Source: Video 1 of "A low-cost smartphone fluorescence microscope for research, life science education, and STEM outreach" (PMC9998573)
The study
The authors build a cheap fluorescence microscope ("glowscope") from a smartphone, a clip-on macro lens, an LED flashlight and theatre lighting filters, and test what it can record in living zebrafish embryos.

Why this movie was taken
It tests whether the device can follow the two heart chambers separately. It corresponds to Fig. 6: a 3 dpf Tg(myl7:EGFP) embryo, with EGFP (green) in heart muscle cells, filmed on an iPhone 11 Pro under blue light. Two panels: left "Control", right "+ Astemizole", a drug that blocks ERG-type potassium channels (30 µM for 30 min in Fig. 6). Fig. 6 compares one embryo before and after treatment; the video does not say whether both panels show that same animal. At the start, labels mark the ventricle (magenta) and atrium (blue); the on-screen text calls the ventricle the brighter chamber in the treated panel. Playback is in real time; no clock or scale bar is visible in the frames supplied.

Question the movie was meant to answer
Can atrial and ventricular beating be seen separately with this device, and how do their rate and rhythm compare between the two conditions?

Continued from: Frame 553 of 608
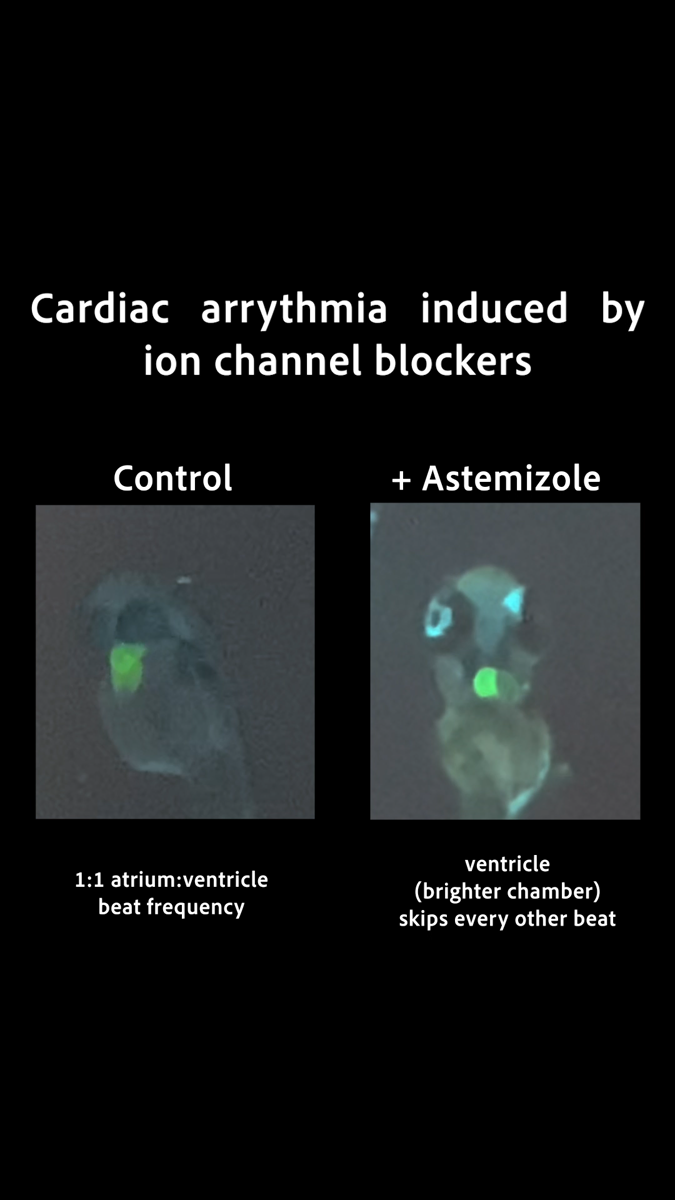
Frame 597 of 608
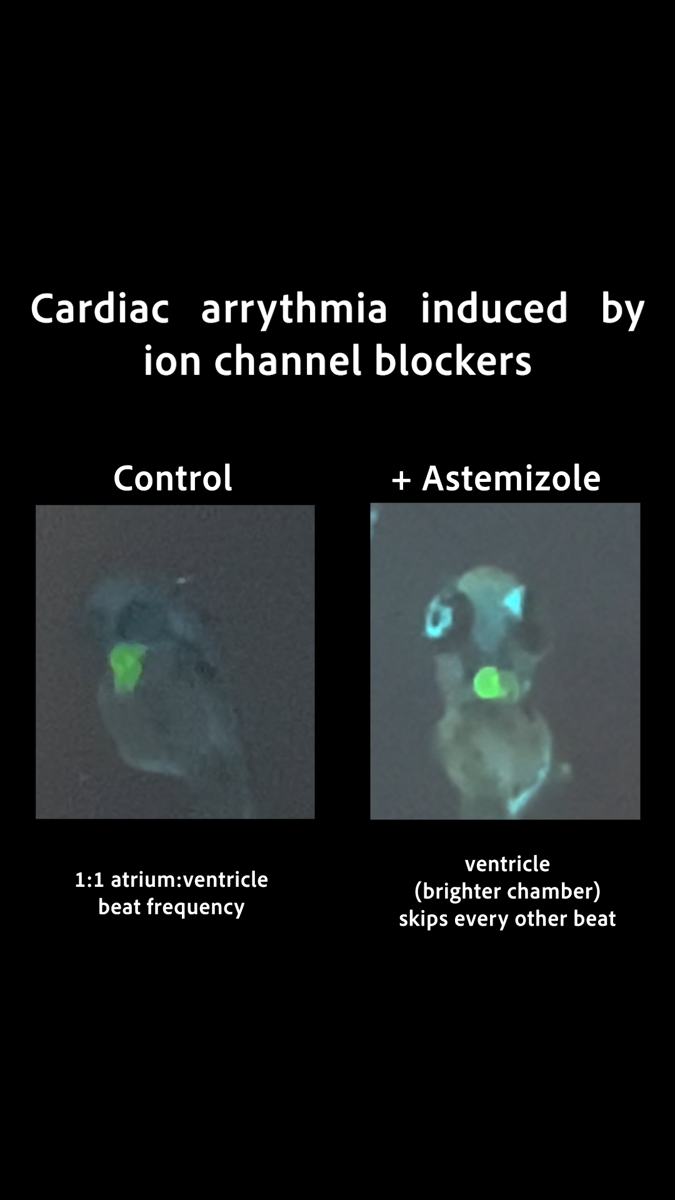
The treated heart makes two complete atrial strokes and nearly a third, and the ventricle contracts after only the first. At each stroke the atrium draws in while the ventricle becomes rounder or bulges toward it, as expected during filling. After the first, the ventricle flattens beside a widening atrium and keeps shrinking, losing about 40% of its profile over some 16 frames. After the second, which meets it at its smallest, it holds an intermediate, flat-sided form until the third stroke loads it fully.

The first stroke is the one that the edit cut off at its earlier showing, and it is now seen to be answered, as the alternation predicted. The later strokes are new footage and continue the same order. This demonstrates 2:1 coupling of contractions in this heart; that ERG-delayed repolarisation causes it is inferred from the drug's known action.

In the control, two atrial narrowings are visible, the second under way at the end, and a compact ventricle follows the first, consistent with 1:1 coupling.

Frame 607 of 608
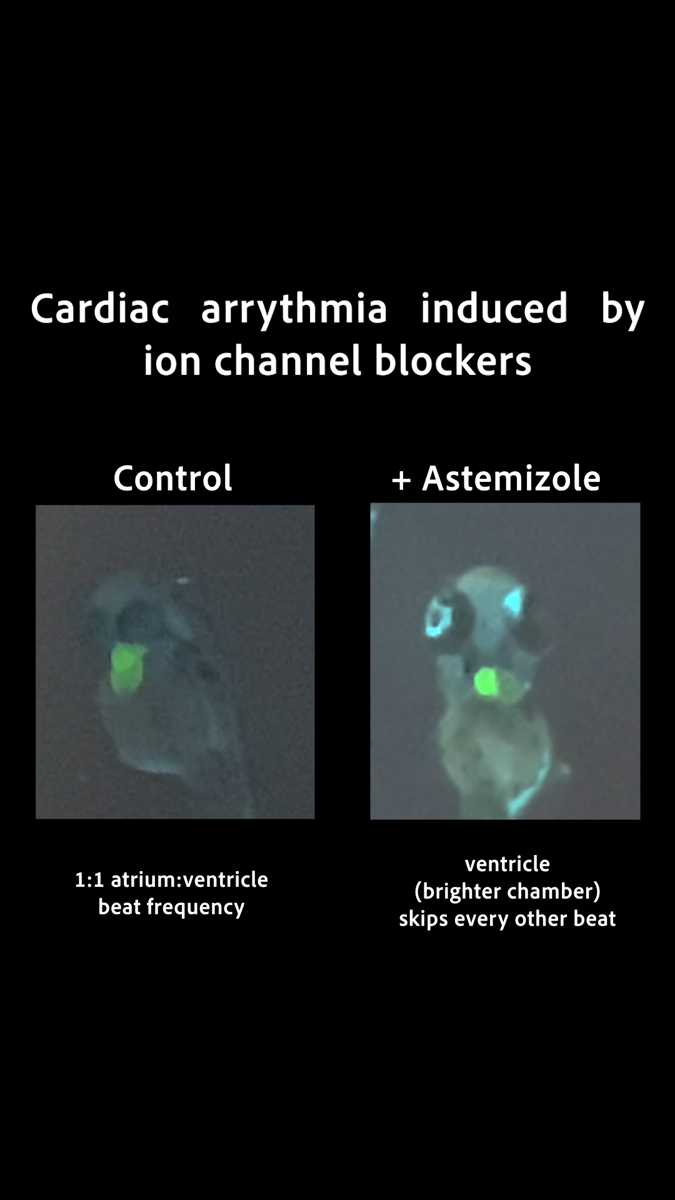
The treated ventricle contracts in answer to the last atrial stroke. The round ventricle first flattens beside a widening atrium and then keeps shrinking once the atrium is already broad, losing over a quarter of its profile in 10 frames. In the recent missed beats its size settled at a plateau soon after the stroke; here it is already below that plateau and still falling, so ejection is under way. The missed stroke before this one and the answer now complete another 2:1 pair, as expected if ERG block lets the ventricle recover only in time for alternate impulses.

In the control, the wide ventricle over a narrow, tapered atrium becomes compact and round as the atrium swells into a broad oval. This follows the atrial emptying seen just before, so the ventricle probably ejected that load, fitting 1:1 coupling for this beat.

The EGFP-labelled muscle lets the two chambers be followed separately in both embryos. The treated atrium beats about every 18 frames and its ventricle every 36; both control chambers beat about every 24.5.

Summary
The embryonic heart moves blood from atrium to ventricle to outflow, and myl7-driven EGFP shows where the muscle of each chamber lies. In zebrafish generally, each atrial impulse triggers the ventricle after a delay. ERG channels help ventricular cells repolarise, so ERG block can leave them refractory when the next impulse arrives.

In the treated embryo, the atrium contracted about every 18 frames and the ventricle every 36. After one stroke the loaded ventricle contracted, its profile falling by about 38% on average over 14 to 16 frames (frames 121–137, 193–209, 345–359, 561–577). The next stroke met the ventricle at its smallest and partly refilled it, and then its profile fell only about 6%: a missed beat (141–155, 211–225, 363–375, 581–595). Answered and missed strokes alternated without exception in both stretches. An edit at 305 restarts the film, and much of the later stretch repeats the first (treated about 345–562, control from about 421), so it is not an independent second recording.

In the control, the chambers traded size about every 24.5 frames, with one ventricular contraction after each atrial stroke.

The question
Yes. The two chambers can be followed separately in both embryos, clearly in the treated one and with more overlap in the control. In the unlabelled stretch (305–607) the treated atrium made 17 strokes; the ventricle contracted after nine, the last still under way at the end, and missed the eight between. That is 2:1 coupling, as captioned. The control showed about one ventricular contraction per atrial stroke over the same span, with no sign of alternation, which is 1:1. If both panels play in real time, the treated ventricle beat at about two thirds of the control rate, while the treated atrium beat about a third faster than the control. Beats per minute need the frame rate, which the frames do not give. The movie shows missing contractions; it does not report voltage, so delayed repolarisation is inferred. Astemizole and other ERG blockers cause 2:1 block in zebrafish larvae in other work (PMC7844309).

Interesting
First, the missed impulse always arrives as the ventricle finishes contracting (209–211, 245–247, 577–579). Terfenadine-treated larvae also kept a contracted ventricle at the missed beat (PMC8533351). I am confident of the timing; a refractory ventricle is likelier than a blocked canal, but EGFP cannot separate them. Voltage imaging of canal and ventricle would.

Second, the treated atrium runs faster than the control's, although ERG blockers usually slow the larval heart (PMC7844309). A different embryo, a warmer dish or a direct effect on the atrium could explain it; confidence in any cause is low. Atrial traces from one embryo before drug, during drug and after washout, at fixed temperature, would test it.

Third, a bright strip appears between the treated chambers as atrial strokes begin, answered or not (245, 307, 343, 505, 577). It therefore goes with atrial contraction, probably canal or atrial muscle bunching. I am fairly sure of the timing, unsure of the structure. Light-sheet imaging with an atrioventricular canal marker would identify it.

